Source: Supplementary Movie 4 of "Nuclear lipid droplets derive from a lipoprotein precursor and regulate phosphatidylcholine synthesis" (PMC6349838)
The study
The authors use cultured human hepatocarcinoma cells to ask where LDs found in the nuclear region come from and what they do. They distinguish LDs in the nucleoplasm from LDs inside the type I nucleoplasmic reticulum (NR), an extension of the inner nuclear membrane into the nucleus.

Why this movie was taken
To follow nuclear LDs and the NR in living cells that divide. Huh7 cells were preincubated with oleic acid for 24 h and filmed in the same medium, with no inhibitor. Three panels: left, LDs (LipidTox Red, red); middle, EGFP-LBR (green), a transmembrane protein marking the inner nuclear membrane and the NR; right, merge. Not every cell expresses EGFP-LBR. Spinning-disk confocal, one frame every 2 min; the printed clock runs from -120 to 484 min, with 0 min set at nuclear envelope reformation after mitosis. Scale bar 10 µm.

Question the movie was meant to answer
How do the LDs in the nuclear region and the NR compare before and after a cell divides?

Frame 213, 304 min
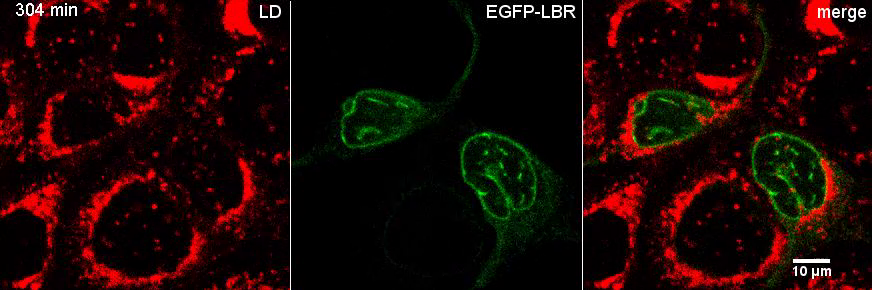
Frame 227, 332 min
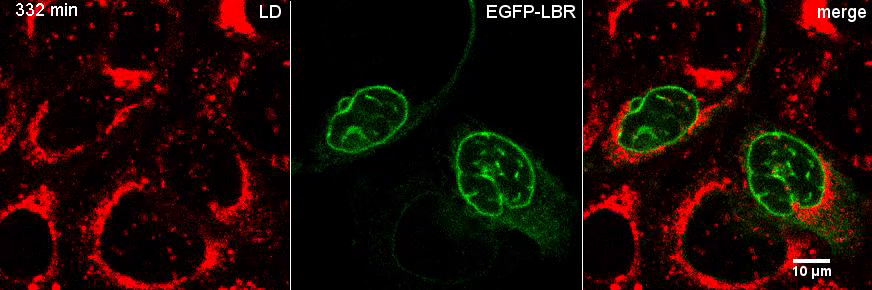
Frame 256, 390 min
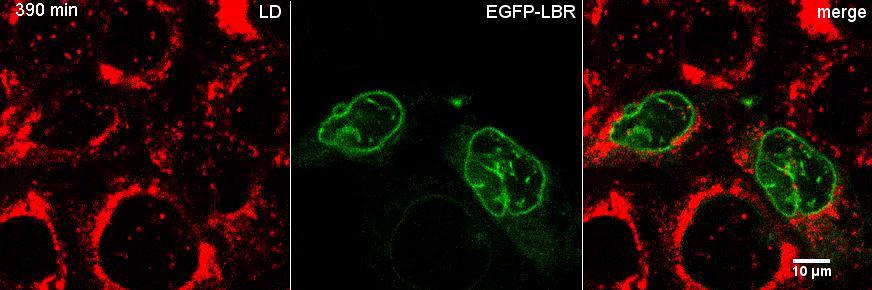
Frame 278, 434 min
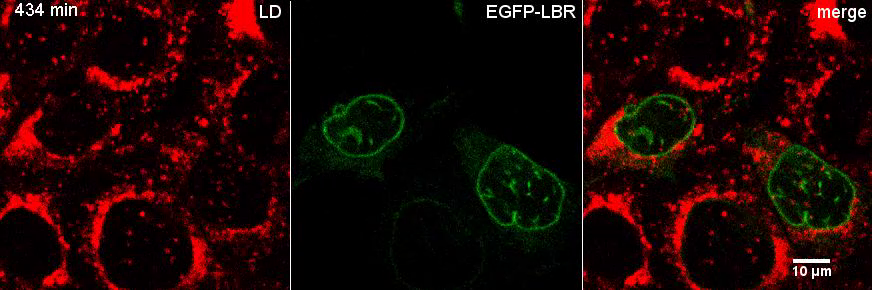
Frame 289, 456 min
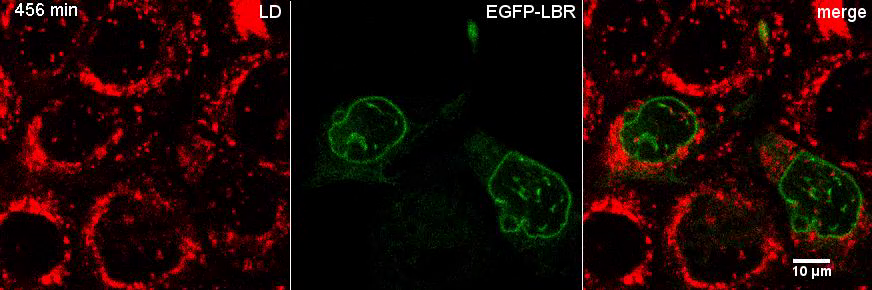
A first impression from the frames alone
LDs line up as a continuation of the NR-like strand, where visible LBR fades. Seen: from about 304-332 min a short straight LBR strand is LD-poor over most of its length. Small LDs recur at one end of it and along the same line, alternating with faint LBR pieces. The arrangement holds through 484 min although the nucleus changes shape and cytoplasmic LDs disperse. Established: in hepatocytes, LDs in the lumen of type I NR can emerge into the nucleoplasm. Inference: the strand and LD row may be one NR element with LBR-poor, LD-bearing segments or ends, so LDs may form, lodge or emerge where LBR is low. Alternatively, the strand tilts out of plane at that end and the LDs sit on its unseen part.

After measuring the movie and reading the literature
Fat droplets sit on a strand's dim end
In one nucleus after cell division, small fat droplets keep their place on the dim end of a membrane strand; that end dimmed in the same two minutes in which the optical slice through the nucleus changed, so it may be partly out of focus and not truly poor in membrane protein.

What is missing comes first. Whether this strand tilts out of focus can be decided only from its z-stack; the authors recorded z-sections, but the movie shows one plane. Everything below concerns one strand in one of two daughter nuclei of one division.

After a hepatocyte divides, nuclear lipid droplets return. The paper argues that they first appear inside the type I nucleoplasmic reticulum, an infold of the inner nuclear membrane marked by LBR. Here droplets seem to carry on the line of a strand where LBR fades.

The arrangement is real. The end facing the rim has more than twice the LipidTox of the bright part in 70 of 98 frames, and from frame 217 about a third of its LBR (0.35, 87 frames). But LBR does not stop: it exceeds an off-strand sample in 98 of 98 frames, and averages show a faint line running past the main droplet to a bright spot near the rim. A weaker droplet sits on the bright part. One element carrying droplets is therefore well supported; that they lie in its lumen is inferred.

That droplets form or lodge where LBR is truly low is not shown. Up to frame 216 the end had 0.71 of the bright part's LBR, with droplets present. Its drop and a sharp rise in contrast of the overlying rim (2.1 to 16.5) both have their change point at frame 217, while the right nucleus shows no unusual change. A changed section explains this most simply.

Several measurements do not help that reading. After the step the ratio follows neither rim contrast (rho -0.14) nor, from 216, haze (rho -0.11). The end stays dim for nearly three hours. A midway fade seems present at frames 160-184, before clear droplets: it need not be caused by droplets, but would also fit LBR loss first. Against a distance-matched null, LBR at droplets is not lower in median in the left daughter (0.96 against 0.98) but is in the right (0.91 against 0.98). I therefore give geometry about 65% and true LBR loss about 20%.

No marker-bearing movie (0 of 3) shows the same row; Movies 1-2 show the published form, LBR rings breaking around droplets. Supplementary Fig 5a already shows droplet-reticulum overlap after mitosis, apparently in the sister nucleus, and Fig 4c lamin loss at rings. A review I opened states that droplets emerge where lamin A, LBR and SUN proteins are depleted; its primary source was unavailable. What is left as new is one profile along one strand.

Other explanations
(a) True LBR-poor part of NR where LDs lodge or emerge (about 20%, 1 strand). For: pairing lasts 87 frames; a midway fade was seen before clear LDs, which also fits LBR loss first; in the right daughter, LBR at 98 on-ridge LD detections is 0.91 of the adjoining ridge against 0.98 for points matched for distance from the ridge, and 37% against 20% are under 0.8 (p 0.002, but the same LDs recur across frames). Against: in the left daughter, the one with this strand, 0.96 against 0.98 (92 detections, p 0.61; under 0.8: 27% against 16%); the end was brighter just before the section changed. 
(b) LDs already in nucleoplasm beside the NR (about 7%). Against: LBR line present in 98 of 98 frames; no ring breakage seen. 
(c) Cytoplasmic LDs in a type II NR or over a sloping envelope (about 6%). For: cytoplasmic LDs lie close at the right end; most plausible for the u 17-25 group. Against: the LD at u 5-8 keeps its place; type II NR is relatively scarce by EM (Fig 2g). 
(d) Crosstalk or compression (about 2%). Against: the separate panels differ in shape.

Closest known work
Nearest, opened: PMC6349838 (source): LDs overlap NR after mitosis, lamin-free LBR rings at LDs, ring disintegration. Left over: only an LBR/LD profile along one linear strand. 
PMC8846306 (passages opened): review; lumenal LDs emerge at INM enriched in PML-II and depleted of lamin A, LBR and SUN1/2, citing Ohsaki 2016. Same idea as the reader's; differs: not a live linear strand. 
Ohsaki et al. 2016: attempted as PMC4700481, not in the open collection, so its LBR data were not checked. 
PMC7266991 (passages opened): lamin-free INM and PML-II. PMC11077042 (passages opened): larger nuclear LDs near lamin A/C-positive NR in Caco2. 
Abstracts only: PMC10133345, PMC6371920, PMC12879034.

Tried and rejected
First strand detector jumped to other NR pieces; replaced by seeded tracking and template alignment. Panel misregistration: zero shift fits better than one pixel. Whole-field focus jump at 217: not seen in red sharpness or the right nucleus. Green flickers in both nuclei together (e.g. frame 216), so ratios were used. Random-ridge null for LBR at LDs ignored off-ridge offset; the distance-matched null replaces it: no median difference in the left daughter, a modest one in the right. Frames are repeats, so p values are descriptive.

